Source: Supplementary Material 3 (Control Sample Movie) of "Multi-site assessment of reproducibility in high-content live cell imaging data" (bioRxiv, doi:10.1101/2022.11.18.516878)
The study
Several laboratories follow one shared protocol, with the same cell line and key reagents, to film migrating cancer cells. They measure how much cell shape and movement data vary between labs, persons, experiments, replicates, cells and time points. In the 2D assay, untreated cells are compared with cells given a ROCK inhibitor (Y27632, 15 µM).

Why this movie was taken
It is the sample of the untreated control condition and accompanies the shared protocol. HT1080 human fibrosarcoma cells stably express LifeAct-mCherry (labels F-actin; shown red) and H2B-EGFP (labels chromatin, so nuclei; shown green). They were seeded sparsely on collagen I-coated glass and incubated for about 2.5 h before medium was added and imaging began. The protocol uses a 20x objective and 5 × 5 tiled fields. Single panel, one frame every 5 min for 6 h (clock 0 to 360 min). Scale bar 200 µm. Which laboratory made this movie is not stated.

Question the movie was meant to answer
How do untreated cells move and change shape on a collagen-coated surface over 6 h?

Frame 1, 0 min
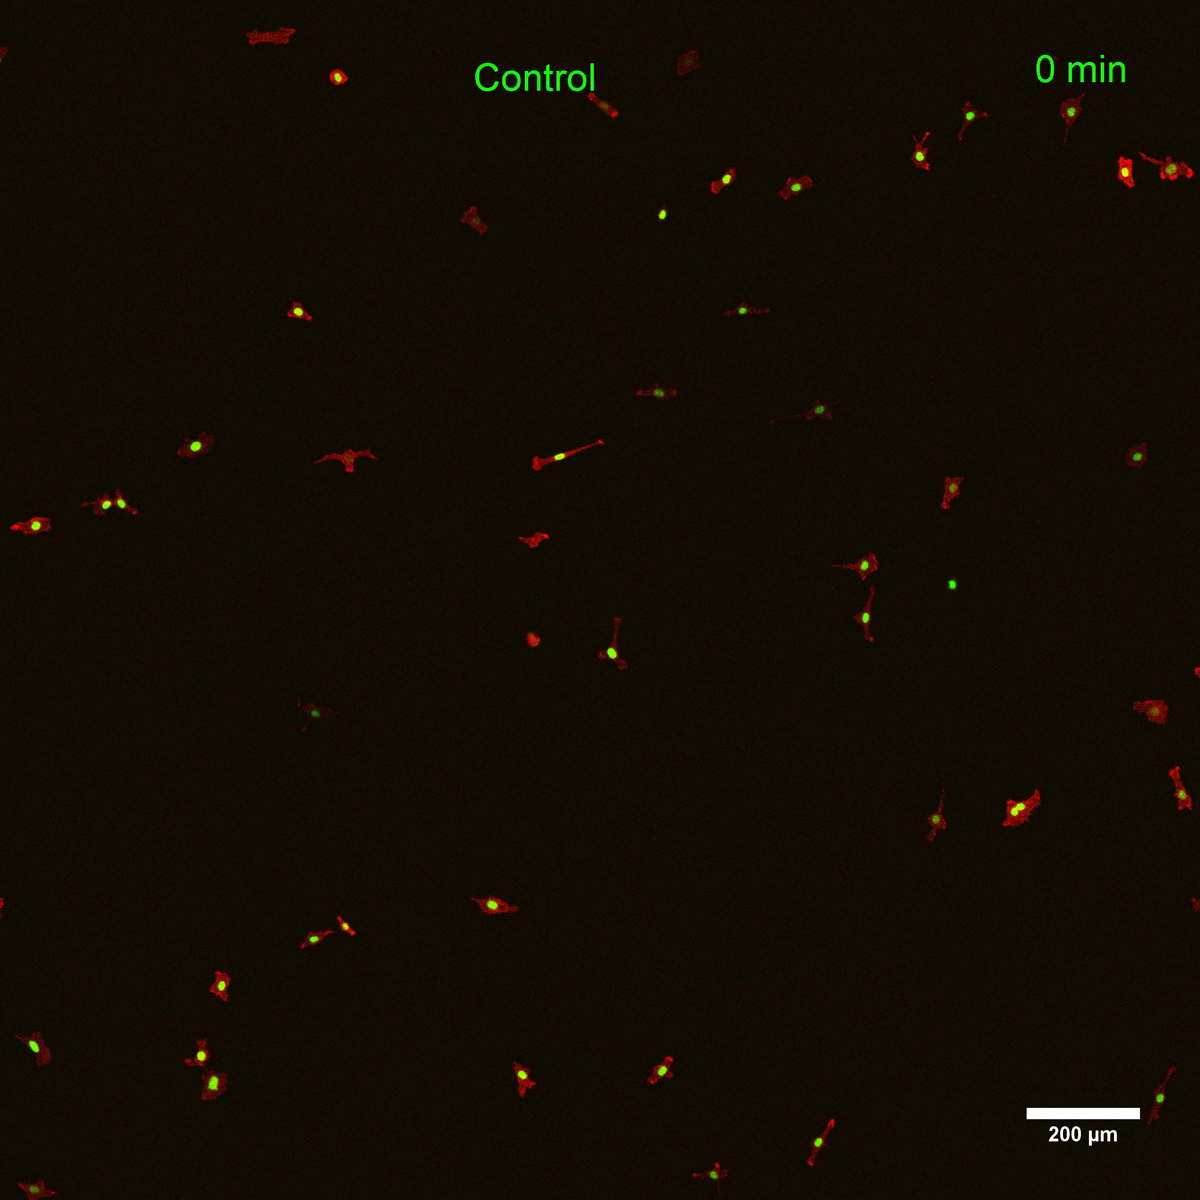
These HT1080 fibrosarcoma cells are already attached and spread on collagen I, which they grip through α2β1, their only collagen-binding integrin [PMC5729022], and many have the uneven outlines of cells ready to crawl. In mesenchymal migration generally, Rac- and Arp2/3-driven actin polymerisation pushes out a front, adhesions anchor it, and Rho–ROCK-driven myosin II contracts the cell body and pulls the rear free. This untreated condition keeps ROCK active, so it sets the baseline for how fast, how far and in what shapes the cells move when protrusion and contraction are balanced.

About 2.5 h after seeding, the population is mixed. LifeAct-mCherry outlines spindles, cells with three or more arms, and broader spread cells; one spindle spans roughly 130 µm, with a wider end opposite a thin process, probably front and tail, though only movement can confirm that. A few compact, round cells may be late spreaders, mitotic or unhealthy. Most cells are isolated, so neighbours should rarely steer them. One cell body holds two adjacent nuclei, which could mean a recent division, a binucleate cell or two touching cells.

Reporter levels vary between cells: some show F-actin with little H2B-EGFP. Of two small, H2B-bright bodies, one shows no LifeAct outline and could be a dead cell or a low expresser. The other carries weak LifeAct with a faint, stubby process, so it may be a small, poorly spread cell.

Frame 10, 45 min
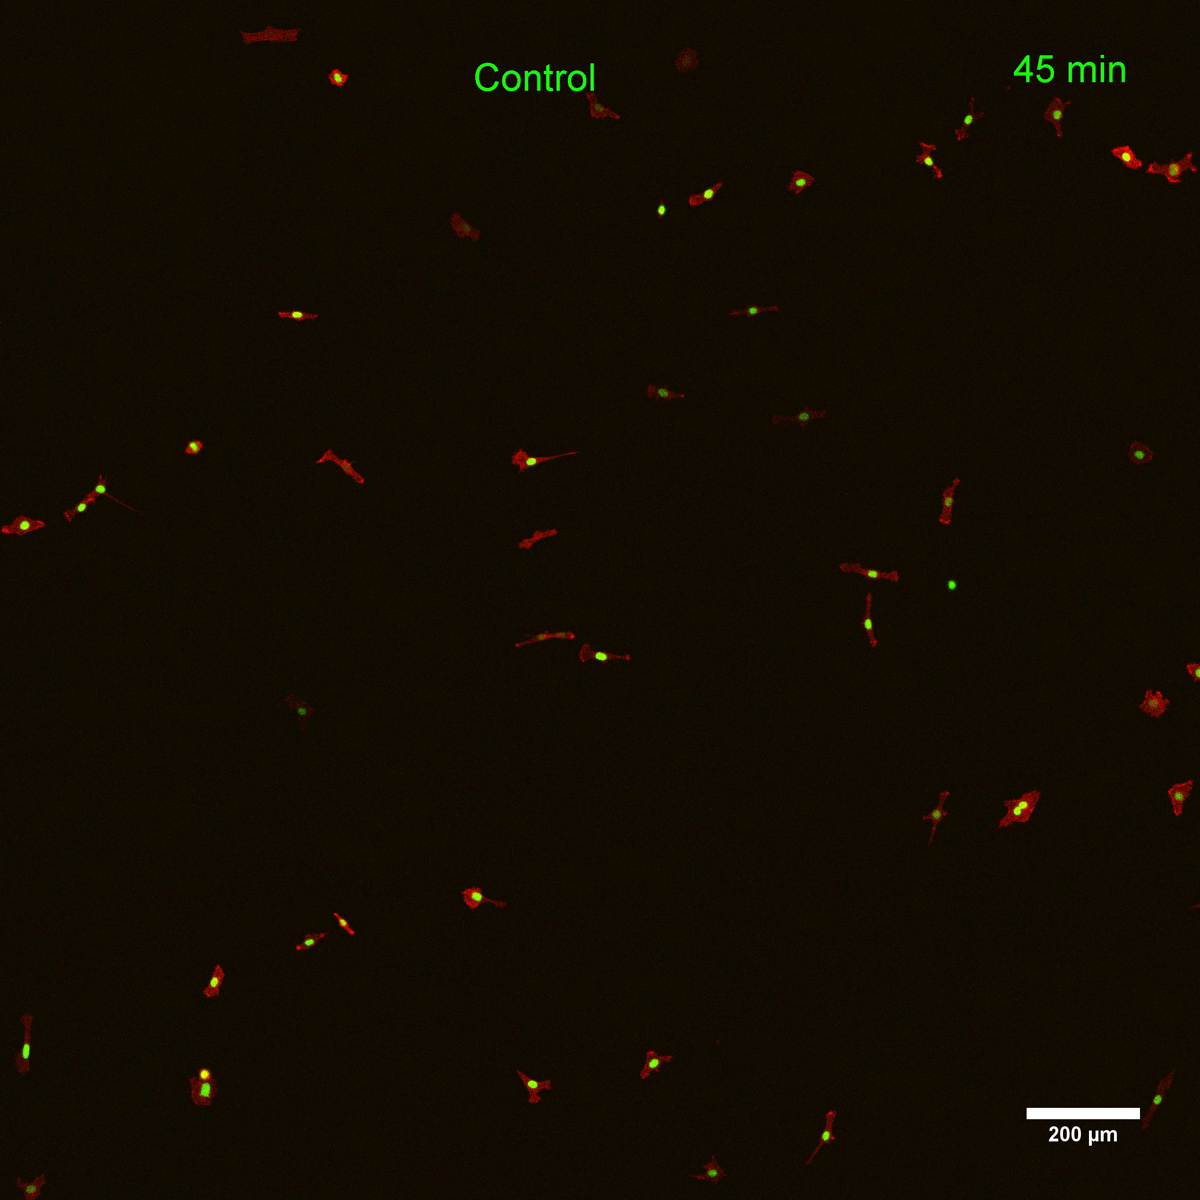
The cells are now crawling, and each sets its own direction, as expected without a guidance cue or crowding. The long spindle confirms its predicted polarity: its nucleus advances about 50 µm (roughly 1 µm/min) behind a fan-shaped LifeAct-rich front, while its thin tail shortens, probably through myosin II contraction and adhesion release. Polarity is not fixed. One cell is broad at one end with a narrow process at the other until about 25 min, then forms its fan at the opposite end by 40–45 min, suggesting that Rac-driven protrusion has switched sides.

One compact cell noted earlier was probably finishing mitosis. It becomes two lobes by 10 min, then an elongated pair about 100 µm across with two faint nuclei, as daughters respread and pull apart. Two other spread cells have rounded up, possibly entering mitosis, though contraction or stress could do the same.

The two-nucleus body stays together and barely moves, making a recent division less likely. The two small H2B-bright bodies also hardly move. The one without a LifeAct outline is probably dead, whereas the other keeps faint LifeAct tips, so it may still be alive.

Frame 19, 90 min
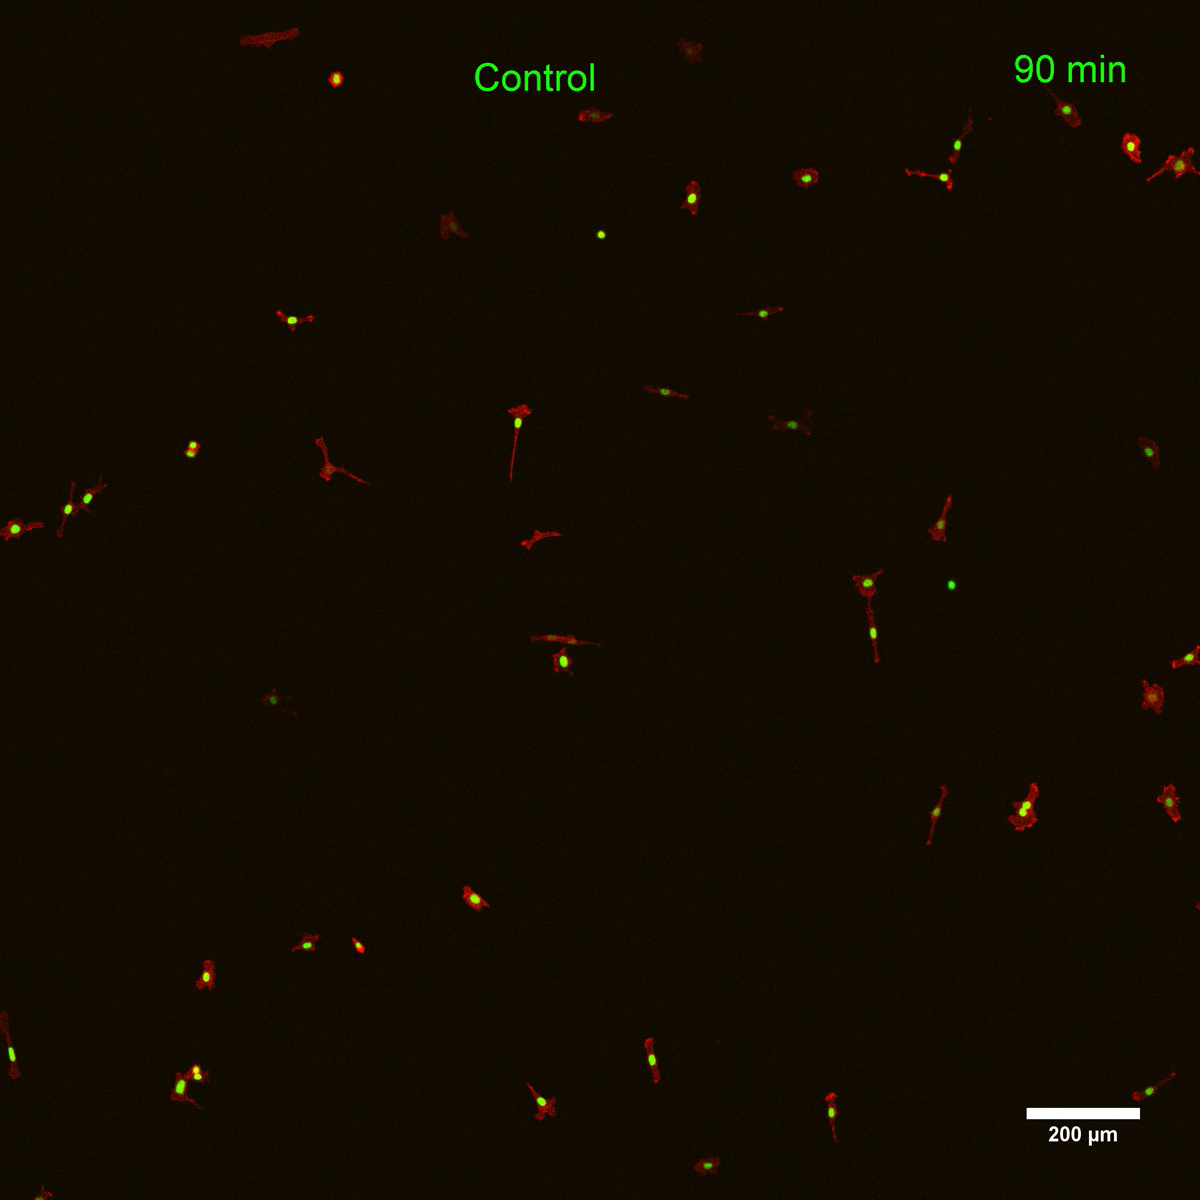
The crawling cells are re-choosing their front. The cell with the long tail turns about 90°: by 60 min its LifeAct-rich fan has split into lobes, and by 70 min one lobe is the new front while the old tail has retracted. The nucleus follows, covering about 70 µm overall, and a new tail stretches out behind it. Competing Rac-driven protrusions probably decide the turn, with ROCK–myosin contraction withdrawing the losers.

Two rounded cells are now confirmed as mitotic. One, beside a spread neighbour, shows two H2B masses from 55 min and the other from 75 min; both pairs of daughters are still compact. A third round cell stays undivided.

One of the small H2B-bright bodies stays put, but the other comes loose. It loses its faint LifeAct tips and rounds by 55 min, while a crawling cell's front comes within about 15 µm by 65 min without visible contact. It then travels about 110 µm, mostly after 80 min and at roughly 8 µm/min. That far outpaces the crawling cells and shows no visible protrusion, so a detached body drifting passively fits best; rounded, amoeboid movement is less likely.

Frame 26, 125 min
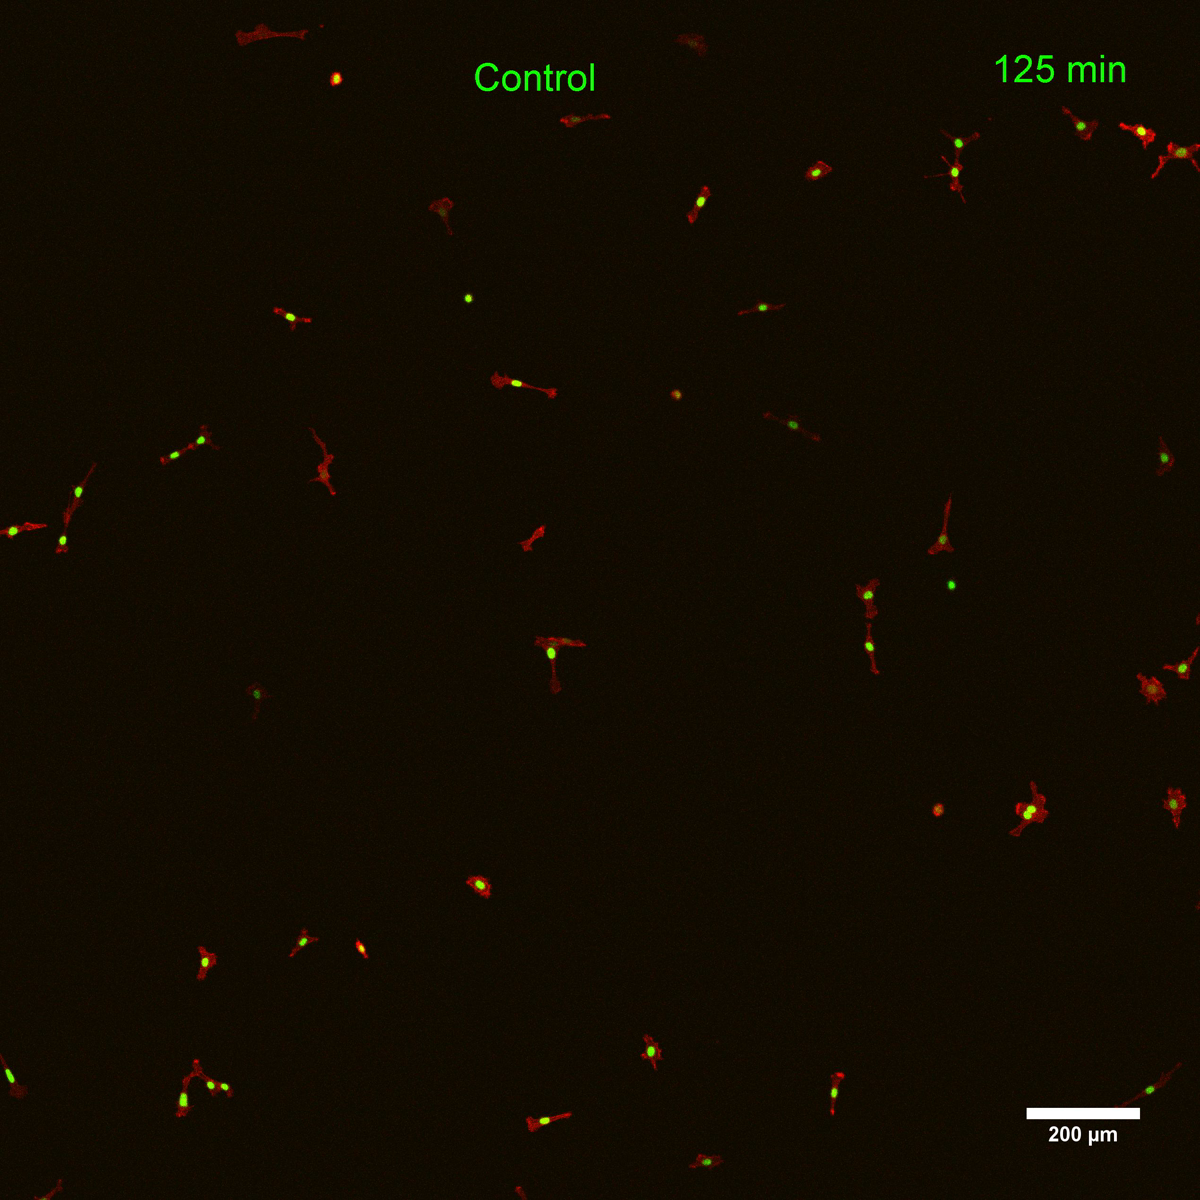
The population is cycling between crawling, rounding and respreading. The cell with the long tail has reset its axis again: its roughly 100 µm tail is drawn in by about 110 min while the nucleus advances some 70 µm, about 3 µm/min until 115 min. The cell then stretches at right angles into a 115 µm spindle with LifeAct-rich lobes at both ends. Its nucleus slows only to about 2 µm/min and turns toward one lobe, so the opposed protrusions probably pull against each other with one already gaining.

The confirmed daughters from the 75 min division have spread, and their nuclei separate from about 15 to 55 µm, so adhesion and protrusion return quickly after division. The second pair is separating too. Two spindle-shaped cells instead round up within 5–15 min, by 115 and 120 min. This is probably mitotic entry, which in other cells relies on RhoA–ROCK cortical tension, though no chromosome separation is visible yet.

The small drifting body glides another 260 µm, slowing steadily from about 9 to 6 µm/min without protrusions, which strengthens the case for passive drift.

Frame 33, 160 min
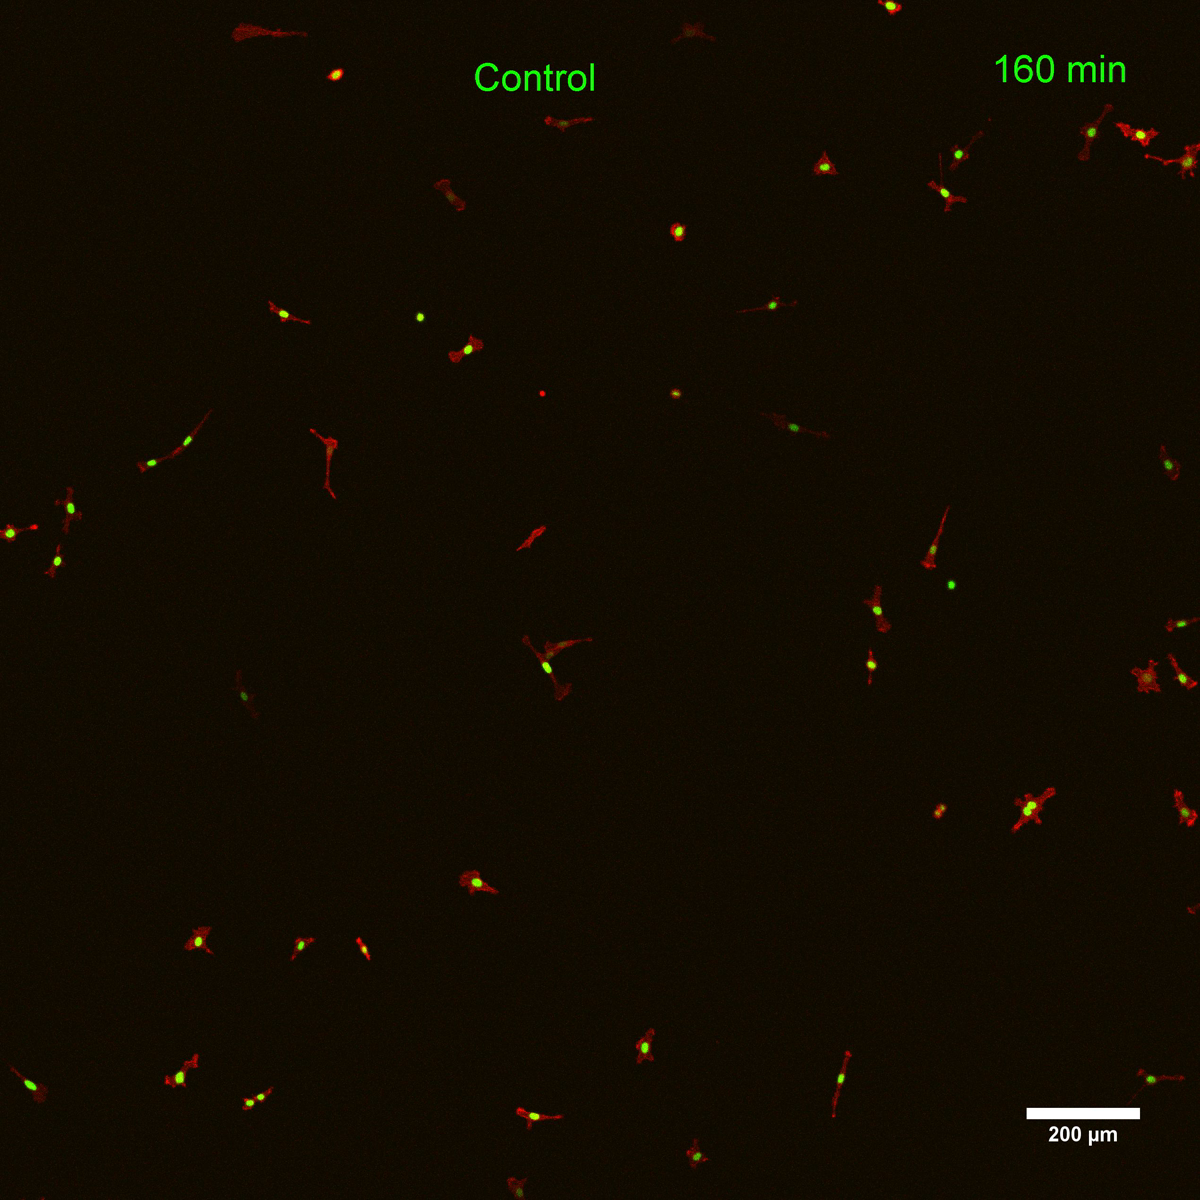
The long-tail cell resolves its tug-of-war by breaking its own tail. One of its two opposed LifeAct-rich lobes wins by 130 min. The losing end stays anchored and thins as the cell stretches to about 185 µm by 140 min. By 150 min a LifeAct-positive piece has separated, and it remains behind as a rounded, anucleate remnant, so the adhesions there apparently held longer than the tail could. Probably freed from this drag, the body recoils and compacts: its nucleus moves fastest between 150 and 155 min, at about 5 µm/min. By 160 min the cell has respread with two new lobes on a different axis, so losing its tail also reset its polarity.

Another spindle cell rounds within about 10 min, possibly entering mitosis. One of the cells that rounded earlier now shows two lobes, each with its own H2B mass, by 155 min, confirming that its rounding was mitotic. The daughters of the 75 min division keep dispersing, their nuclei now about 75 µm apart.

The small drifting body pauses until 130 min, then moves again, so its drift is intermittent.

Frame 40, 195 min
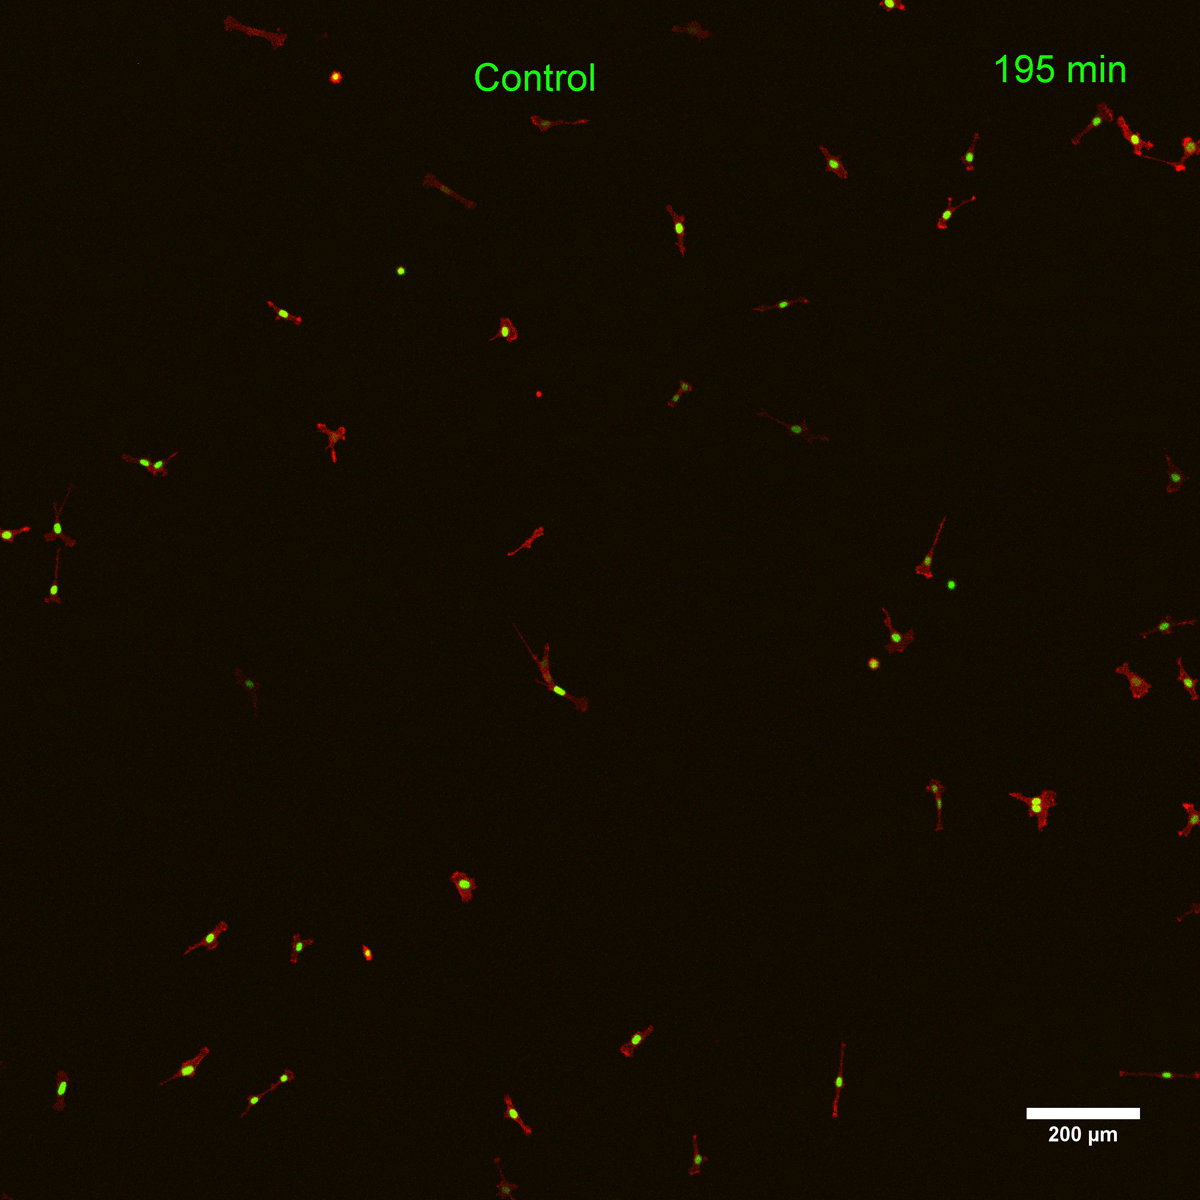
The population keeps coupling division to fast respreading. One compact cell's H2B splits into two masses by 165 min, confirming mitosis, and by 185–195 min its daughters are stretching out. The daughters of the 155 min division respread over the same period. Rounding is not always mitotic, though: another round cell respreads from 165 min into a spindle of about 90 µm with a single nucleus. A different spindle cell has become spherical at 165 min and has not divided.

The cell that lost its tail again resolves two opposed lobes. It stretches while its nucleus slows below 1 µm/min until 165 min, then one end forms the LifeAct-rich fan. Its new tail, long at 180 min, is drawn in by 195 min with no fragment visible, so rear adhesions probably released in time.

The daughters of the 75 min division reverse their dispersal: one turns back, bringing the nuclei from about 75 to 25 µm apart. A polarity switch or residual link could explain this.

